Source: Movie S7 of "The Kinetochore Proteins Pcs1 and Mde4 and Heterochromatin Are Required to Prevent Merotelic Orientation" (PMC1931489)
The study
The authors work with fission yeast (Schizosaccharomyces pombe), whose kinetochores each bind several microtubules. They ask what two proteins of the central centromere, Pcs1 and Mde4, and the heterochromatin flanking the centromere (which depends on Clr4) do in the attachment of kinetochores to the spindle and in chromosome segregation.

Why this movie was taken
It is the wild-type control for live films of pcs1Δ and clr4Δ mutant cells made with the same marker. The cells express Nuf2-GFP, a GFP-tagged kinetochore protein, so the bright signal reports kinetochores. DNA, microtubules and the cell outline are not labelled. It is a single greyscale panel of 166 by 182 pixels and 40 frames, with no printed clock or scale bar. Selected frames are in Figure 6A with times in minutes, but the frame interval and the pixel size are not given in the text available here.

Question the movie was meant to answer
How do the kinetochore signals look, move and change shape over time in a living wild-type cell, for comparison with the mutants?

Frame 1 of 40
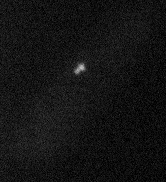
Fission yeast carries three chromosomes, so a mitotic cell has six sister kinetochores, each able to bind several (about two to four) microtubules. Nuf2 belongs to the Ndc80 complex, the outer kinetochore's main link to microtubules, so Nuf2-GFP marks where chromosomes meet the spindle. In interphase the centromeres normally cluster at the spindle pole body as one compact spot. In this yeast's closed mitosis they are released and captured by a short spindle inside the nucleus, sisters attach to opposite poles, and cohesin cleavage lets them part. Because each kinetochore has several binding sites, one could bind microtubules from both poles (merotely), and opposing pulls would then stretch it or leave it lagging. Pcs1, Mde4 and pericentromeric heterochromatin might help prevent this; this wild-type cell sets the baseline.

Here the kinetochores are gathered in one small, elongated cluster, with a broad, brighter end and a narrower extension, rather than a single round dot. They are probably spread along a short spindle before anaphase, with several overlapping below the resolution limit. The cluster lies roughly along a faint diagonal haze that may be the cell body. With neither spindle nor poles labelled, one frame cannot establish bi-orientation or exclude a loosened cluster at mitotic entry; later movement should tell.

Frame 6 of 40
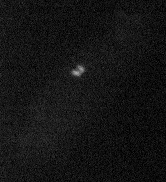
The kinetochores are being moved about but not yet parted. Over these frames the cluster changes shape every time it is sampled: it lengthens into a bent chain around frame 4, then draws back by frame 6 into two lobes joined along one side. This extension is reversed, so it is not the start of anaphase. In other fission yeast studies, kinetochores on a short pre-anaphase spindle slide back and forth as their microtubules grow and shrink, while cohesin holds the sisters together and pulls them back after stretching. The same process probably operates here, which favours mitotic kinetochores over a resting interphase cluster.

The two lobes need not be two sister sets; each could contain kinetochores of several chromosomes. The bend suggests that some kinetochores lie off the spindle axis, although a spindle tilting in depth could also shorten the projected cluster. Bi-orientation therefore remains unproven, and in this wild-type cell a brief irregular or stretched outline cannot by itself be read as merotely.

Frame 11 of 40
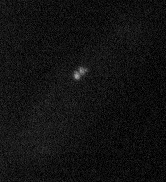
The kinetochores go through a second round of spreading and regrouping, and sister separation still has not begun. The compact cluster opens into an arc, straightens by frames 8 and 9 into a row of about three blurred spots roughly half again as long, then shortens by frame 11 into two main lobes with a small projection. The straight row suggests that the kinetochores are strung along one axis, probably a short spindle, which makes the earlier bend look temporary. At frame 10 a spot stands out at one end, but it is soon drawn closer to the rest.

Repeated recoil fits microtubule pulling opposed by cohesin and elastic centromeric chromatin, as known from other work. Individual kinetochores cannot be followed, so collective sliding or a spindle tilting in depth could contribute. The row is dimmer when longest, probably because the same Nuf2 is spread out or partly out of focus rather than lost from kinetochores.

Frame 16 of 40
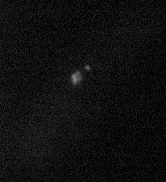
The kinetochores are moving back and forth along the axis and changing how they are shared between its ends, but they are not yet segregating. At frame 12 they form a row of three spots. By frame 13 most are gathered toward one end, with a faint spot detached at the other. At frame 14 they form two similar groups, but this is not anaphase, because the groups close up again at frame 15. By frame 16 the imbalance has reversed: most kinetochores form a broad cluster toward the formerly sparse end, and one small spot sits alone opposite.

A reversal along one line strengthens the case for a spindle with kinetochores pulled both ways. The lone spot at frame 16 carries roughly a ninth of all the Nuf2 signal, a slight underestimate because its blurred edges are cut off. That is nearer the sixth expected of one kinetochore out of six than the third expected of a sister pair. It is therefore probably a single kinetochore whose sister is in the cluster, the two stretched apart while cohesin holds. A kinetochore can thus stand apart in a wild-type cell before anaphase, and this alone does not indicate lagging or merotely.

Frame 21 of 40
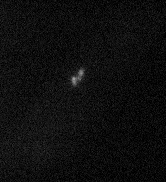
The kinetochores are still oscillating within a bounded length, and the sisters have not segregated. The spot that stood alone at frame 16 is back against the cluster at frame 17, while a small projection appears at the opposite end. A lone spot reappears at the original end at frames 18 and 20, and each time it has regrouped by the next frame. The kinetochores are most compact at frame 19 and form two touching groups at frame 21, much as they did before earlier recoils.

The longest spreads show no progressive increase, which fits a spindle of roughly constant length, the pre-anaphase state known in fission yeast. The repeated returns suggest that the displaced kinetochore stays tethered, probably by cohesin and centromeric chromatin, while microtubules keep pulling or releasing it. Whether one kinetochore makes all these excursions is uncertain, because each reverses within about one frame and identities are lost in the cluster. The changing shapes alone cannot show whether every attachment is correct.

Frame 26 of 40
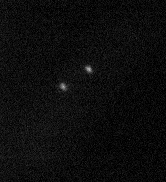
The sister kinetochores have very probably separated into two sets, so this looks like anaphase onset. At frames 22 and 23 they are still unevenly spread along the axis, with at least three spots at 23. By frame 24 they form a longer, curved chain, and at frame 25 two blurred groups, dim probably from defocus or movement during exposure. At frame 26 they sit in two compact, similarly bright spots with no visible signal between them, unlike the ragged lobes of earlier recoils.

End to end, the chain at frame 24 is already nearly nine-tenths as long as the separated pair at frame 26, though one end is out of focus and may look longer than it is. The middle of the axis, filled at frame 24, is empty two frames later, so the kinetochores there have been drawn to the ends while the whole array lengthened only a little. That fits anaphase A: separase cleaves cohesin and shortening microtubules bring kinetochores to the poles, while in fission yeast the spindle keeps roughly the same length (PMC4631777). A little spindle elongation in the same frames cannot be excluded. The match in brightness is consistent with three kinetochores per set, though they cannot be counted. No laggard is visible here; continued separation would confirm anaphase.

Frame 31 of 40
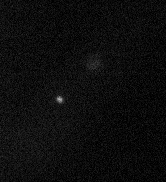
The separated kinetochore sets are now carried steadily apart, confirming the anaphase onset inferred at frame 26. Their spacing grows by a little over half by frame 30 without recoiling, unlike the earlier oscillations. Each set stays compact, so the kinetochores are probably already at the poles and the spindle itself is lengthening: anaphase B. In fission yeast, overlapping microtubules from opposite poles grow and are slid apart by motors such as Klp9 and Cut7, while Ase1 bundles the overlap (PMC6517423). The axis turns by about twelve degrees by frame 28 and then nearly holds. The turn brings it close to the long axis of the cell, as far as the faint haze of the cell body shows, so the lengthening spindle is probably pivoting into line with the cell.

Neither set is drawn out toward the other and no signal trails between them, so no merotelic laggard is evident, though one out of focus could be missed. At frame 31 one set becomes a broad, faint disc while the other stays sharp; it has most likely left the focal plane rather than lost Nuf2 or scattered. The spindle may therefore be tilted in depth, and the small increase in spacing at this frame could underestimate its elongation.

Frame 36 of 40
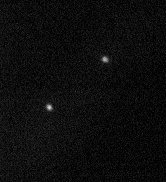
Anaphase B continues, and the spindle carries both kinetochore sets outward at a nearly constant pace. Their spacing rises by about half from frame 31 to 36, in similar steps and without recoil, and is now more than twice that at frame 26. Both sets move, by comparable amounts, as expected if antiparallel microtubules slide apart in a central overlap. In fission yeast, growth of microtubule plus ends at this midzone compensates for sliding, so the overlap persists as the spindle lengthens (PMC9018073). The steady pace here fits that balance, although tilt could affect the measured spacing.

The set that blurred at frame 31 is sharp again by frame 33 and about as bright as its sister, confirming defocus rather than Nuf2 loss. Both sets have also become rounder and narrower than just after separation, with brighter centres but about the same total signal. The three kinetochores in each set are probably drawing together more tightly at the pole, although better focus could contribute. No distinct kinetochore signal lies between the sets, so clean segregation remains the best reading. The axis holds its direction until frame 35, then turns by about seven degrees away from the cell's long axis, perhaps as the longer spindle pivots.

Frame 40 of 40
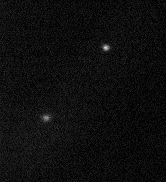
The spindle is still elongating as the movie ends. The kinetochore sets move apart by about another quarter between frames 36 and 40, without a pause or recoil, reaching about three times their spacing at frame 26. With no plateau, midzone sliding and microtubule growth have probably not stopped. Spindle breakdown and cell division are not seen.

The axis swings a few degrees further by frame 37, then turns back by about twelve degrees by frame 40, undoing the recent turn and bringing the spindle close to the cell's long axis again. The long spindle thus appears to rock rather than rotate one way. Contact of its poles with the sides of the narrow cell, or astral microtubules, might steer it back, but neither is labelled here. One set blurs at frame 40, most likely because its pole leaves focus again.

Both sets stay compact, with no distinct signal between them. This wild-type cell thus sets the control pattern: kinetochores stretch and shuffle before anaphase, then part cleanly. Any merotelic attachment either did not form, was corrected, or was too weak to leave a visible laggard.

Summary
Nuf2 sits in the outer kinetochore, where chromosomes bind spindle microtubules, so Nuf2-GFP follows how the spindle handles centromeres. The frame interval is unknown, so times are frame numbers. Through frame 23 the kinetochores spread, bunch and regroup along a short axis without lasting separation. Known fission yeast mitosis suggests that sisters, still joined by cohesin, are pulled by growing and shrinking microtubules; the repeated recoils at frames 4–6, 8–11 and 14–15 fit that tug-of-war.

Between frames 24 and 26 a long chain resolves into two compact, similarly bright sets, very probably anaphase onset. Separase cleavage of cohesin would free the sisters, and shortening microtubules would gather them at opposite poles (anaphase A). From frame 26 to 40 the sets move apart without recoil, to about three times their frame 26 spacing. This is anaphase B, in which midzone microtubules slide and grow to lengthen the spindle. Elongation has not plateaued when the movie ends.

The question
In this wild-type cell the kinetochore signals form a changing cluster of lobes, chains and occasional lone spots (frames 1–23). They then resolve into two compact sets (frames 24–26), which part steadily and stay compact to frame 40. No set stretches toward the other and no distinct signal lags between them. In the paper's pcs1Δ film (Movie S2), made with the same marker, a separate spot lies plainly between the two sets for several frames, so an in-focus laggard of that kind should have been visible here. The movie answers the descriptive question clearly for the separated sets, most directly in frames 26–40, but only partly for individual kinetochores, which overlap before anaphase. One cell without labelled microtubules, sometimes out of focus (frames 31 and 40), cannot show that merotely never formed or how often wild-type cells lag.

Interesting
First, a lone kinetochore spot repeatedly leaves the cluster and returns (frames 13, 16, 18 and 20), switching ends once. In the three sharp cases it holds about a ninth of the total Nuf2 signal, with its blurred edges cut off. This suits one of six kinetochores better than a sister pair, so it is probably one sister stretched away from the other. I am confident of the excursions, but not that one chromosome makes them all. Marking one centromere with lacO/LacI alongside a pole marker would tell.

Second, the chain at frame 24 already spans nearly nine-tenths of the end-to-end length at frame 26, while its middle empties. The kinetochores may therefore reach nearly stationary poles before the spindle lengthens much, separating anaphase A from B, as described in other fission yeast work (PMC4631777). I am moderately sure, given focus changes and sparse sampling. Faster three-dimensional imaging with labelled poles would test it.

Third, the axis turns by about twelve degrees toward the cell's long axis by frame 28, swings some ten degrees away by frame 37, and is back by frame 40, while the midpoint between the sets barely moves. The spindle may rock about a centred position while both halves lengthen equally. I am fairly sure of the geometry but not the cause, so astral microtubules or cortical contacts could be labelled and then disrupted.

